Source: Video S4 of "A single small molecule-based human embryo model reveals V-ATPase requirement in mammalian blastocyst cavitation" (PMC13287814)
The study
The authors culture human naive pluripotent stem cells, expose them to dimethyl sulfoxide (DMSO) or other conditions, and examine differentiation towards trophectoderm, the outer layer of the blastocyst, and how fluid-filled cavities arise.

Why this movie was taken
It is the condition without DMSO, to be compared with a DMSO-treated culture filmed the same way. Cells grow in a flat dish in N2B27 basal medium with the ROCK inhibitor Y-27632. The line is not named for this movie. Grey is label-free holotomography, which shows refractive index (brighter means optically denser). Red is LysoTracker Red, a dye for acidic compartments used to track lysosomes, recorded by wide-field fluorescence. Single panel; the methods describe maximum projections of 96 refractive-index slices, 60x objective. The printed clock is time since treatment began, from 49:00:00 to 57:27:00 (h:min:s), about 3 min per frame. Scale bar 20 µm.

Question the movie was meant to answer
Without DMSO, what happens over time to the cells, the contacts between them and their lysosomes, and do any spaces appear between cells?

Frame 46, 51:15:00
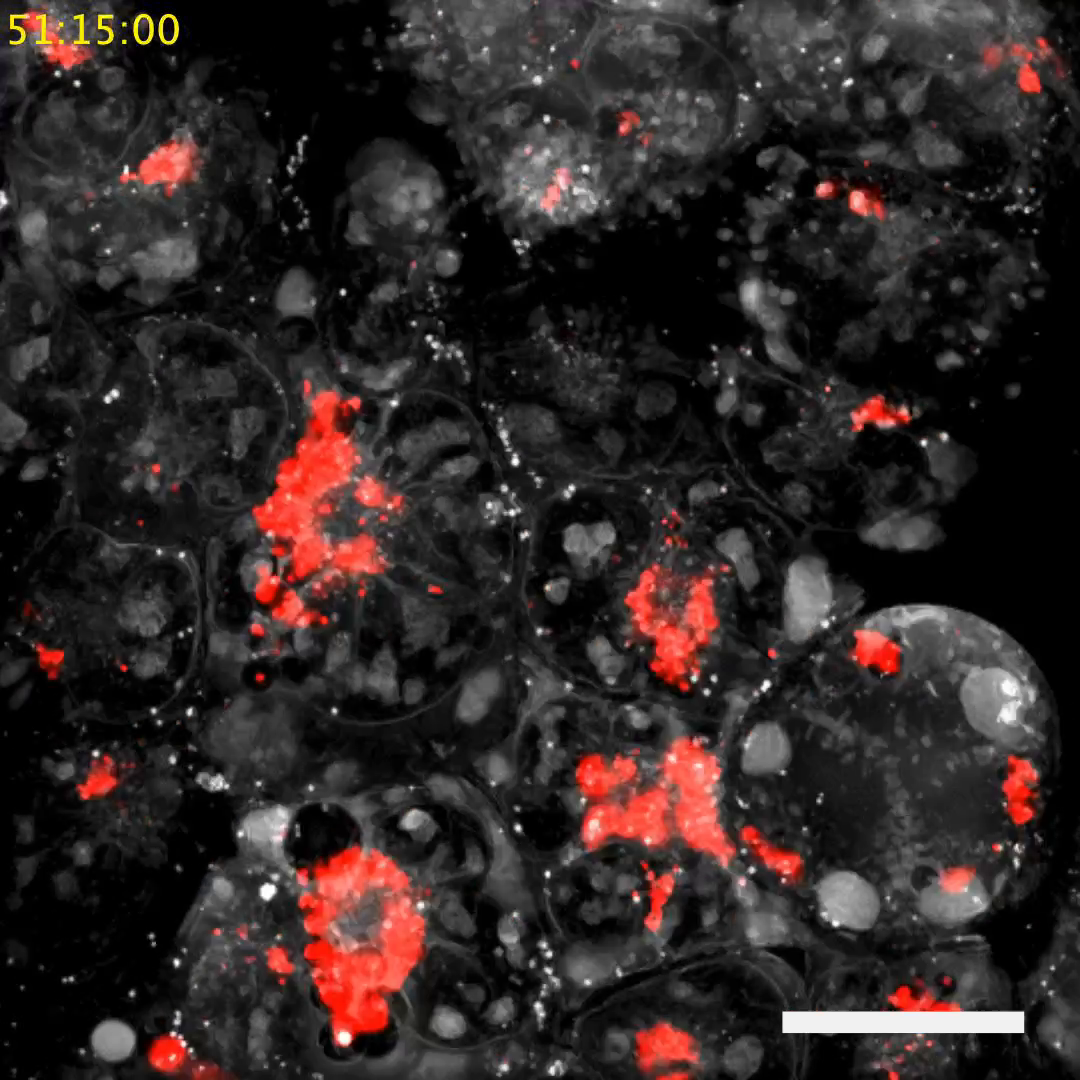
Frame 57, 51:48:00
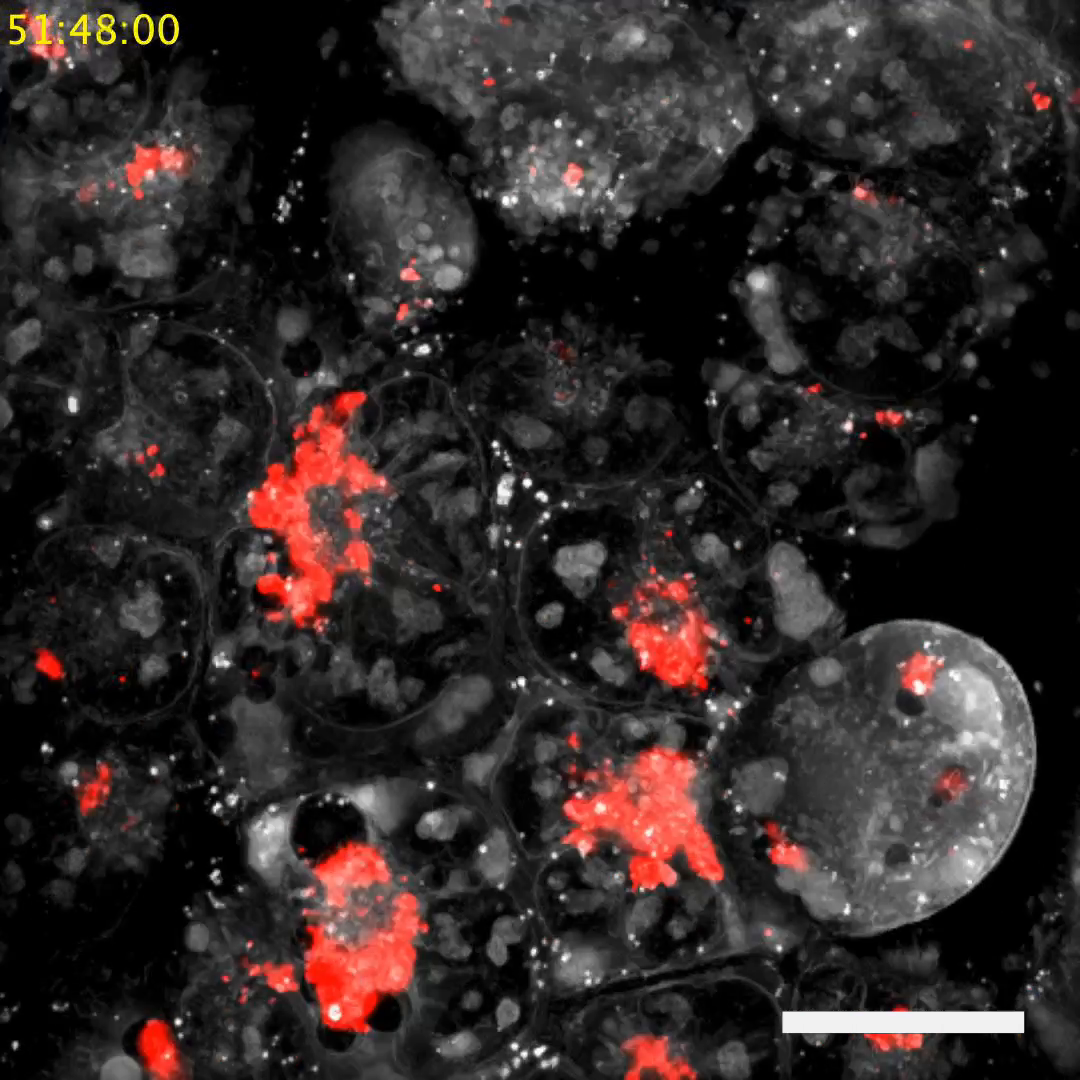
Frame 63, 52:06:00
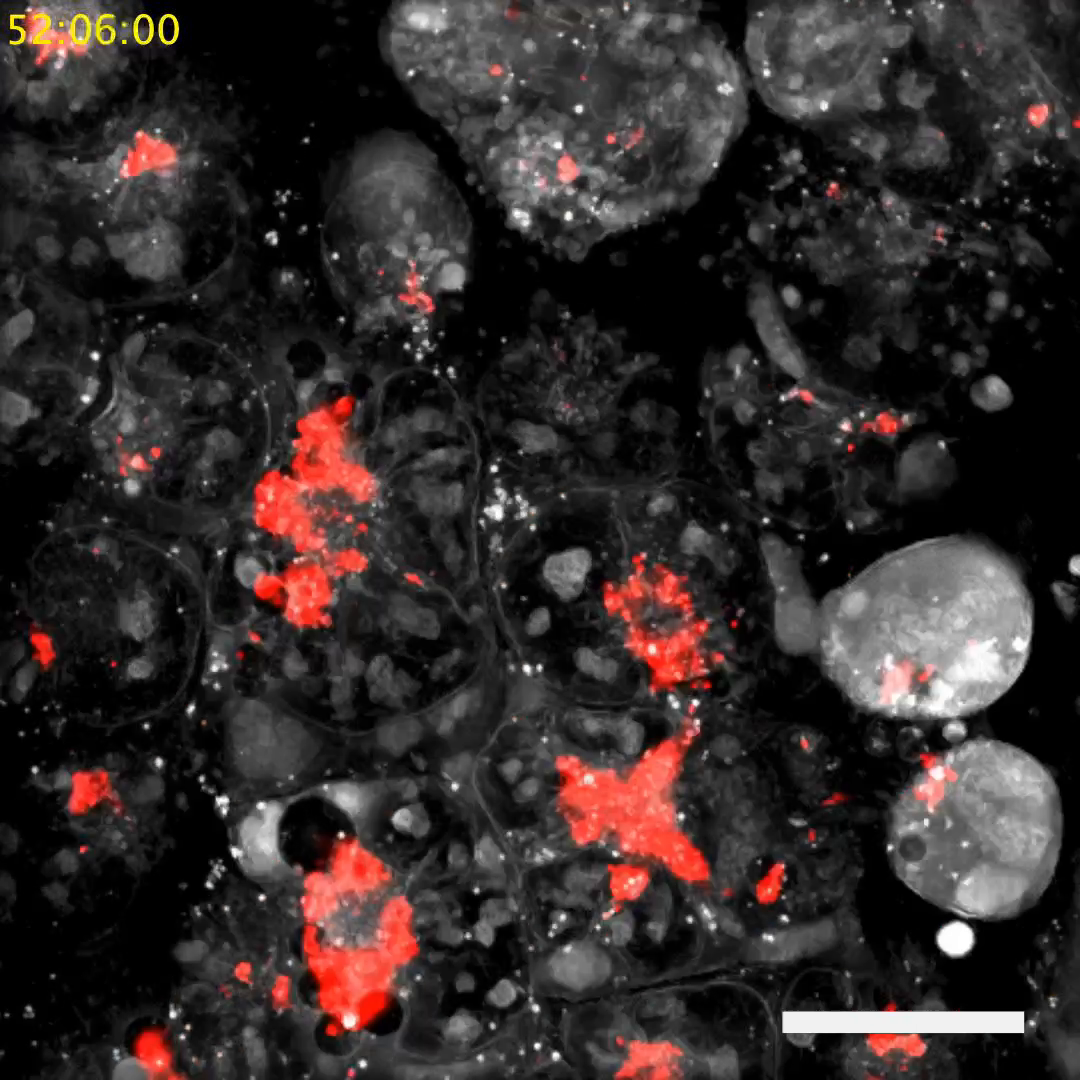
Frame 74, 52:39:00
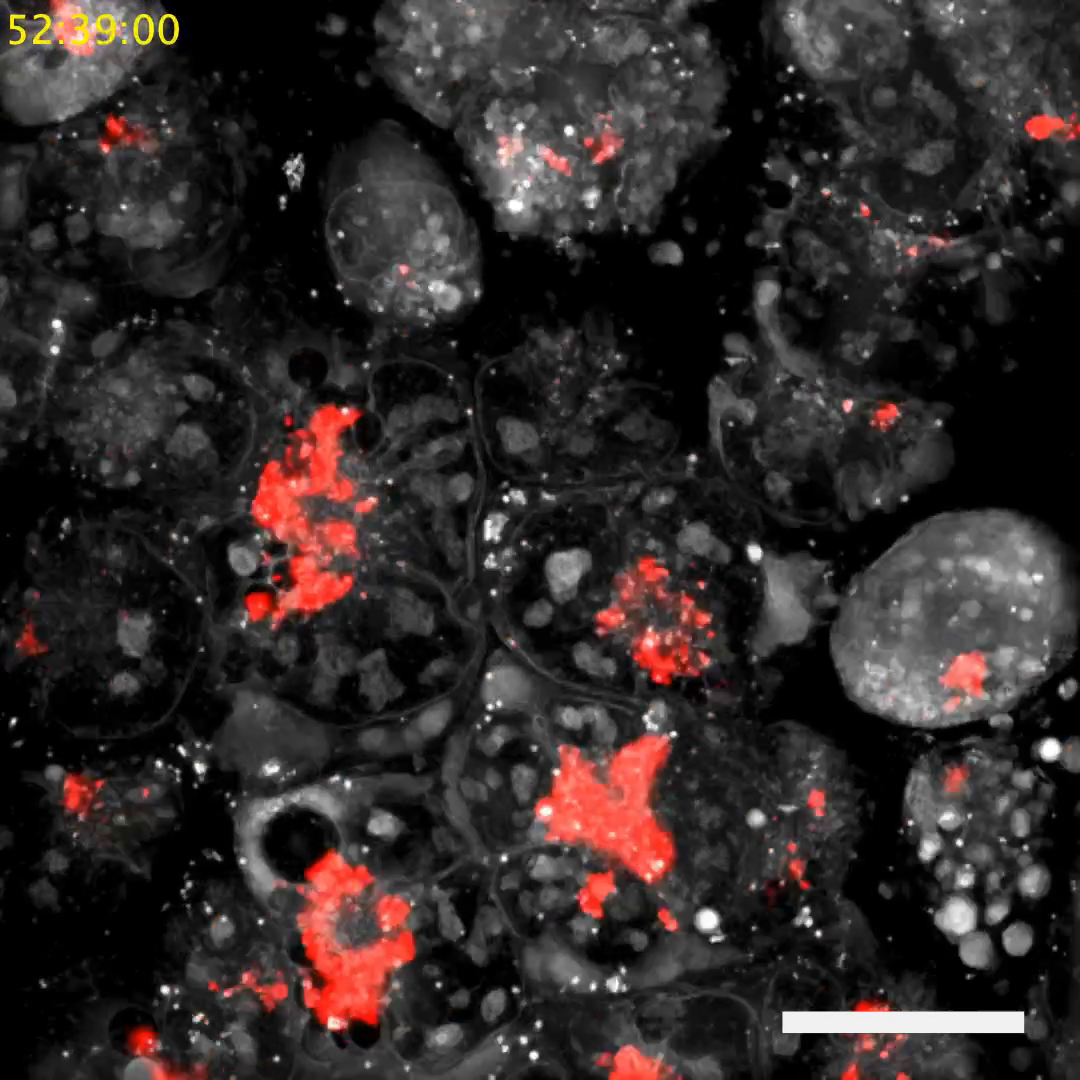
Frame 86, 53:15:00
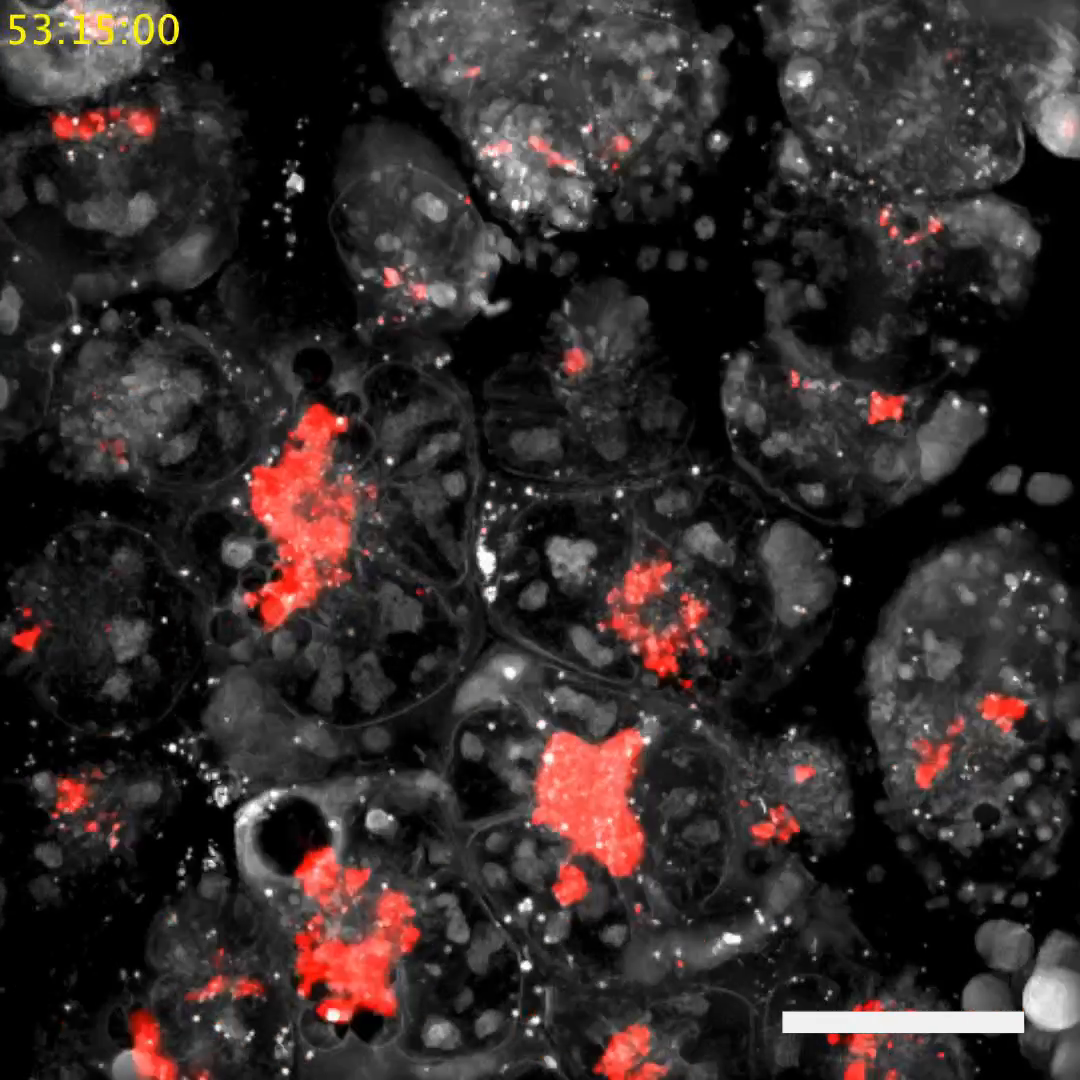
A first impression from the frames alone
A tripolar division is partly undone: two of three daughters rejoin about an hour after cleavage and stay together. Seen: a Y-shaped chromosome arrangement lasts from about 50:45 to at least 51:27. Three bodies separate between 51:57 and 52:06. The two free daughters stand apart until about 52:51, are joined by a broad neck at 52:57, and lie in one smooth outline by 53:15 that shows no new cleft through 57:27. Known: ROCK supports stable furrow closure, and a cell with extra centrosomes can form a multipolar spindle. Inference: furrow regression through an unsealed bridge would turn a probably binucleate cell into a new polyploid cell plus one aneuploid sister. This would be a self-renewing route to multinucleation under ROCK inhibitor. It matters because Y-27632 is in the medium of this control, and any effect on ploidy would also bear on lineage readouts. Overlap in projection or engulfment of one sister is not excluded.

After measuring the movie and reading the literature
Two of three sister cells rejoin after division
In the control film one large cell split three ways, and about 45 minutes later two of its three daughters closed the gap between them and looked like one cell for the remaining four and a half hours, although no membrane dye was used to prove it.

What cannot be shown comes first. No membrane, DNA or centrosome marker, full z-stack, ploidy measurement or drug-free culture is available, so cytoplasmic continuity, binucleation and any role of Y-27632 are untested. The claim concerns one event.

At the right of the sheet a large cell rounds up and divides. Its nucleus shows two lobes, or two nuclei, until about frame 27. From frames 34-36 to about 50 the chromosomes form a three-armed plate. At frame 60 three chromatin groups separate; one stays flat in the sheet and two become round daughters above and below each other.

The round daughters part at frames 63-64 (52:06-52:09), and a dark gap lies between them to frame 77 (52:48). In a maximum projection this excludes a broad connection, not a thin bridge. Between frames 77 and 79 the gap fills. Row-averaged brightness is about 5-29 in all gap frames but one, 39 at frame 78 and 48 at 79. The sharp lower edge of the upper daughter disappears and granular texture runs across. The pair then stays joined to frame 170.

Several measures do not help. The lysosome clusters stay about 80-90 px apart from frame 78 to 128 and only by eye form a broken row at 150-170. Outline solidity rises to 0.92-0.93 at frames 83-84 but falls back in several later frames, partly through debris. The brightest-path measure failed. A notch appears on the left edge late.

The main rival is tight re-adhesion of two complete sisters. Supplementary Fig. S10f prints what I match as the same field at two depths: at 55 and 57.5 h the body is one oval in the bottom panel without a visible partition. That favours a single cell, but print resolution is low, and some neighbours there also touch without a dark gap. Two bipolar divisions did not rejoin (0 of 2), but neither is a fair control. Engulfment is unlikely, because the lower daughter keeps lysosomes and re-spreads.

I put shared cytoplasm at 0.7, most simply through regression over an uncut bridge. The idea of a self-renewing route to multinucleation under Y-27632 is not shown; both arms contain the drug.

The paper prints stages of the event in Fig. S10f but, in the passages searched, does not mention it. Multipolar division, bridges and rejoined daughters are known in cancer cells (PMC6721694), and tripolar mitosis in human embryos (PMC5575028). Only the setting is new.

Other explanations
1) Complete cytokinesis, then tight re-adhesion of two flat sisters (0.25). For: normal behaviour, close adhesion in N2B27, late notch, lysosome clusters staying about 80 px apart. Against: edge lost within 2-3 frames, texture continuous, no partition in S10f bottom panels. No proper control exists: the other S4 sisters had not touched again by frame 24, when I stopped following them, and the S5 sisters, which touch with edges visible, are in DMSO, where gaps between cells are the phenotype.
2) Overlap in projection (0.03). Against: S10f depth panels.
3) Engulfment of a dying sister (0.02). For: heavy blebbing at frames 70-82. Against: lysosomes stay bright, the cell re-spreads, and a nucleus-like area persists.
4) Membrane fusion after abscission: 0.14, counted inside the 0.7 for shared cytoplasm. For: apparent full gap. Against: needs a fusogenic step; a thin bridge cannot be excluded.
5) Drift, splice or display artefact (<0.01): a check.

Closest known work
Nearest opened: PMC6721694 (passages), heated human cancer cells imaged live. Same: multipolar division, bridges between daughters, cytokinesis failure, cell fusion, and polyploid cells that then divide multipolarly; it cites HeLa daughters drawn back into a binucleate cell through bridges. Differs: cancer cells, heat. Left as new: only the setting, one event in naive human pluripotent cells in N2B27 with Y-27632, filmed label-free.
PMC5575028 (passages): tripolar mitosis common in human cleavage embryos, with genome loss; rejoining not found in the passages read.
PMC9528162 (passages): bovine zygotes with multipolar cleavage and multinucleated products; not a rejoined pair.
PMC6412785 (abstract only): multinucleated frog epithelial cells made by culture with or without Y-27632.
PMC9957731 (abstract only): multipolar endomitosis and division without cytokinesis in giant cancer cells.

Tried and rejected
Brightest-path measure: rejected, contradicted by visible gaps and visible joins. Late silhouette solidity: rejected, contaminated by debris and image edge. Lysosome convergence as proof of mixing: dropped, since distance stayed near 80-90 px to frame 128 (printed output was cut soon after). One or two nuclei in the mother: unsettled even with five-frame medians. Controls: 0 of 2 bipolar divisions followed rejoined (S4 lower left to frame 24; S5 to frame 150), but neither is tripolar and neither is a fair test of re-adhesion in N2B27. A drug-free comparison does not exist among these movies.

